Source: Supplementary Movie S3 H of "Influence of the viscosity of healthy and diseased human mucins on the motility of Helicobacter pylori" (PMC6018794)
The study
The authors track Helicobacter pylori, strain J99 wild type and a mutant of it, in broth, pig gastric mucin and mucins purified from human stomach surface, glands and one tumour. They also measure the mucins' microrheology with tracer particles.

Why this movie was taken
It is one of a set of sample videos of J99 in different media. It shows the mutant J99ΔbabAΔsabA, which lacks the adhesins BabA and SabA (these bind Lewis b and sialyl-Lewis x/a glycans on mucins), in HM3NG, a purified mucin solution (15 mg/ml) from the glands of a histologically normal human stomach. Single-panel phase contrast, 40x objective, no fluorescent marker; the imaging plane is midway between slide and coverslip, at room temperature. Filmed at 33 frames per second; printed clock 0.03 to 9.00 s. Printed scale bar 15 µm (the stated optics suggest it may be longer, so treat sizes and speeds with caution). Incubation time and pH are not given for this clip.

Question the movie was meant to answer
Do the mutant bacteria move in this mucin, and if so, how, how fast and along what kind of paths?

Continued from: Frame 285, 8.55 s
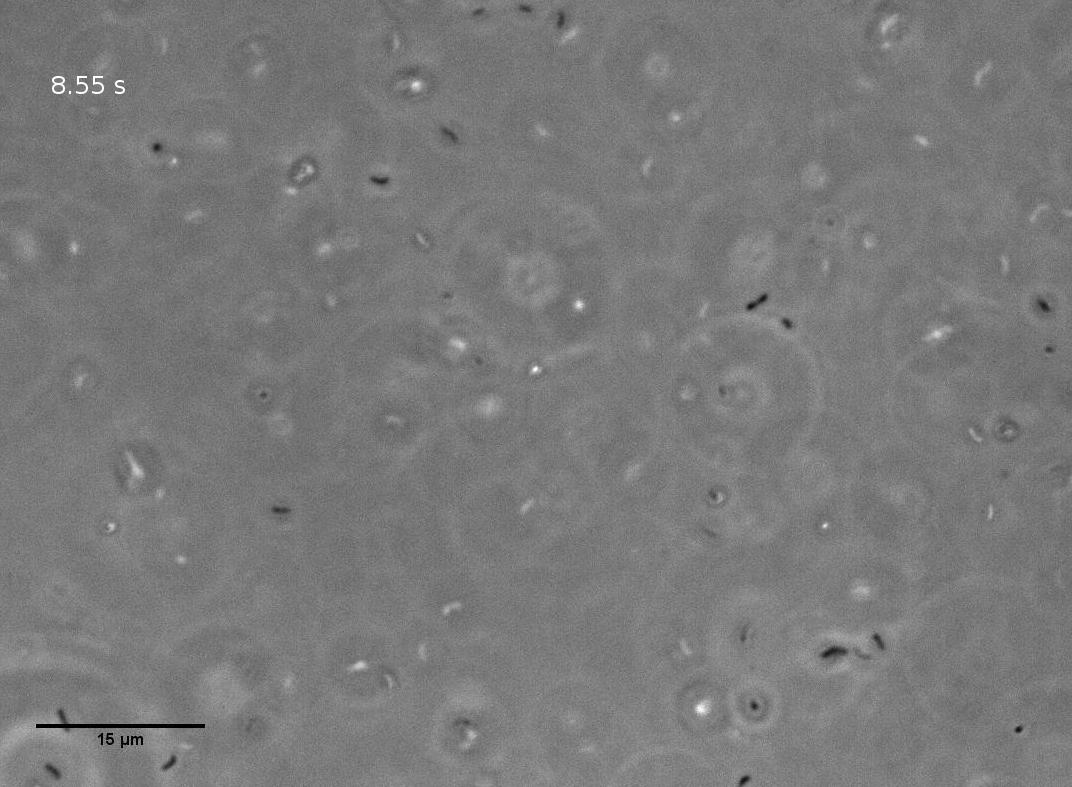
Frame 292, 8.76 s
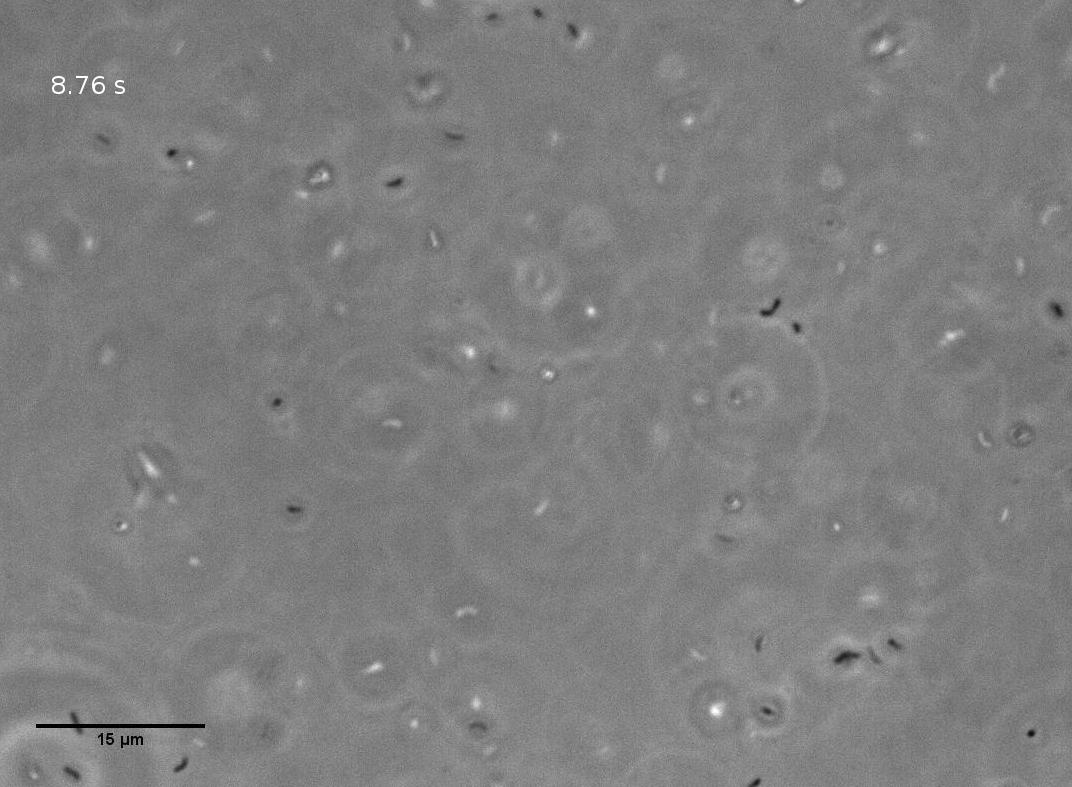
One mutant reverses here, and its swimming has to be separated from a shared displacement. Between 8.61 and 8.67 s, nearly every cell, whatever its heading, jumps about 1 µm the same way and then stays put. A shift so abrupt and uniform is probably a jolt to the stage or sample, not motility.

At the same moment, the bright cell at the left, which had been running steadily at about 13 µm/s by the printed scale, slows over two frames and turns back through nearly 180°. It then retraces its path at about 22 µm/s. The jolt alone cannot explain this, because the return continues long after the other cells are still. A switch in motor rotation fits, and the faster return is in line with the faster of the two swimming modes known in *H. pylori* [PMC7834020]; unseen depth could also contribute. Whether the jolt triggered it cannot be told from one cell.

With the shift subtracted, a blurred rod just below and right of centre covers about 3.5 µm in 0.21 s, roughly 17 µm/s, on a nearly straight heading. At upper left, a dark rod comes into focus and advances at about 8 µm/s on a different course. The curved upper-middle rod still makes about 3 µm/s relative to its neighbours.

The constricted pair goes from nearly straight to a hook, by flexing or by turning in depth. In the row of three, the cells tilt and turn but make no headway.

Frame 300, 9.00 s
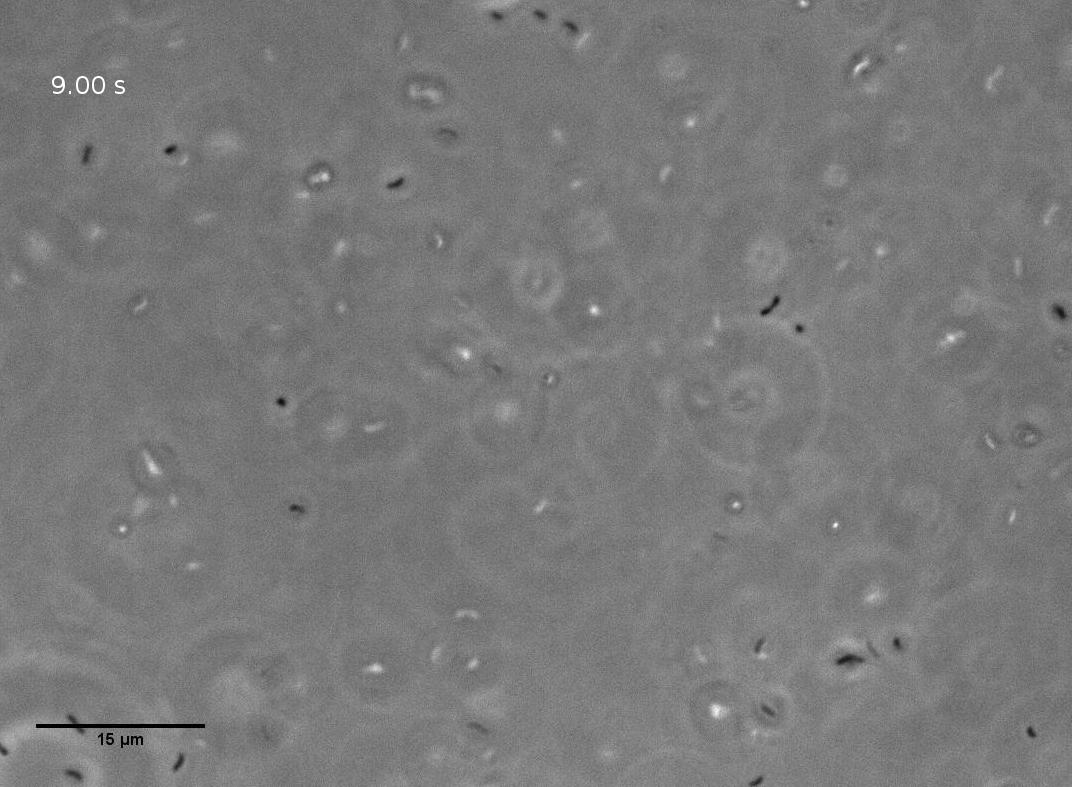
The mutants are still swimming when the clip ends. A bright rod at the left, now on the return leg after its reversal, sharpens while covering 5.3 µm in 0.24 s, about 22 µm/s by the printed scale, well above the 13 µm/s it made before turning. A blurred cell nearer the middle heads nearly the opposite way at about 18–20 µm/s, beside another making about 9 µm/s. The upper-left dark rod keeps about 8 µm/s while its body swings through a large angle and its path barely bends, which fits body wobble more than a turn. The joined pair straightens again.

Over 9 s, then, a minority swim along nearly straight, three-dimensional paths at roughly 3–23 µm/s in projection. Several reverse nearly along their own tracks, most clearly near 1.7, 3.9, 6.3, 7.2, 7.4 and 8.6 s, so their motors still switch in this mucin. This gland mucin does not immobilise all cells by gelation; why most make no headway remains open. Without wild type here, the adhesins' effect cannot be judged.

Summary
*H. pylori* swims by rotating polar flagella with motors powered by the proton motive force. Mucin can oppose that thrust through viscous drag, gel confinement or adhesin binding. This mutant lacks BabA and SabA, so their contribution to binding is absent.

From 0.03 to 9.00 s a minority of cells swim through the normal-gland mucin, at any moment roughly one in fifteen of those that can be tracked, while most only turn or jiggle. Runs go in different, sometimes opposite, directions (3.1–4.0 s), which excludes flow as their cause. The longest stay in view for about 2.5 s and cover about 50 µm with little bending, and many cells change depth. Swimmers pass others closely and continue (5.10, 5.9 and about 7.6 s). Some reverse, retracing much of their track: clearly near 1.7, 3.9, 6.3, 7.2, 7.4 and 8.6 s, and probably near 0.8 s, where two cells touched. Slow shared drift moves the stationary cells about 4 µm over the clip, including a roughly 1 µm jolt at 8.61–8.67 s, probably mechanical. The free turning of stationary cells suggests they are not rigidly held. Their idleness could reflect inactive motors, local confinement or residual adhesion.

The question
The movie answers this partly. It clearly shows that some mutants move actively: the opposed runs at 3.12–3.99 s and the long runs at 0.6–2.9 s and 1.7–4.2 s are the best evidence. Their paths are nearly straight or gently curved, three-dimensional and broken by occasional reversals, at roughly 3–23 µm/s in projection by the printed scale. Many swimmers fall near 13–22 µm/s; the curved upper-middle rod (7.02–8.76 s) is among the slowest. Absolute speeds remain uncertain because the scale may be wrong and travel in depth is hidden. A reversal frequency and the exact motile fraction cannot be given, because cells keep leaving focus. Without wild type, other mucins or pH, the movie cannot show whether losing the adhesins matters.

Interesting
Slow and fast swimmers coexist within micrometres, as at 5.01 s (4–5 against 18 µm/s). The difference is clear; its cause is not. Motor output, flagellar number or local mucin structure could explain it. Three-dimensional tracking with flagellar staining, membrane-potential dyes and tracer beads beside each cell would separate these.

Several reversing cells swim at different speeds in the two directions: about 13 then 22 µm/s at 8.6 s, about 5 then 11–12 at 1.7 s, and 17 then 8 at 6.3 s. In other media *H. pylori* is faster with its flagella pushing than pulling, by about 1.5-fold [PMC7834020], so this is probably the same asymmetry in mucin, though unseen depth could mimic it. Three-dimensional tracks with labelled flagella would test it.

Swimmers' bodies swing or alternate between short and long (5.01–5.10, 7.05–7.20, 8.76–9.00 s). This probably reflects a curved body rolling against its flagella, and perhaps contributing to thrust. I am moderately sure, but 33 frames per second may undersample it. Filming at 200 frames per second or more, with straight-rod mutants for comparison, would test it.

A joined, constricted pair repeatedly hooks and straightens without travelling (7.02–9.00 s). It is probably a late-dividing cell, perhaps with a flexible junction, but a rigid bent pair turning in depth, or two adhering cells, could look similar. Membrane and flagellar labels, followed through separation, would show which it is and when daughters start swimming.

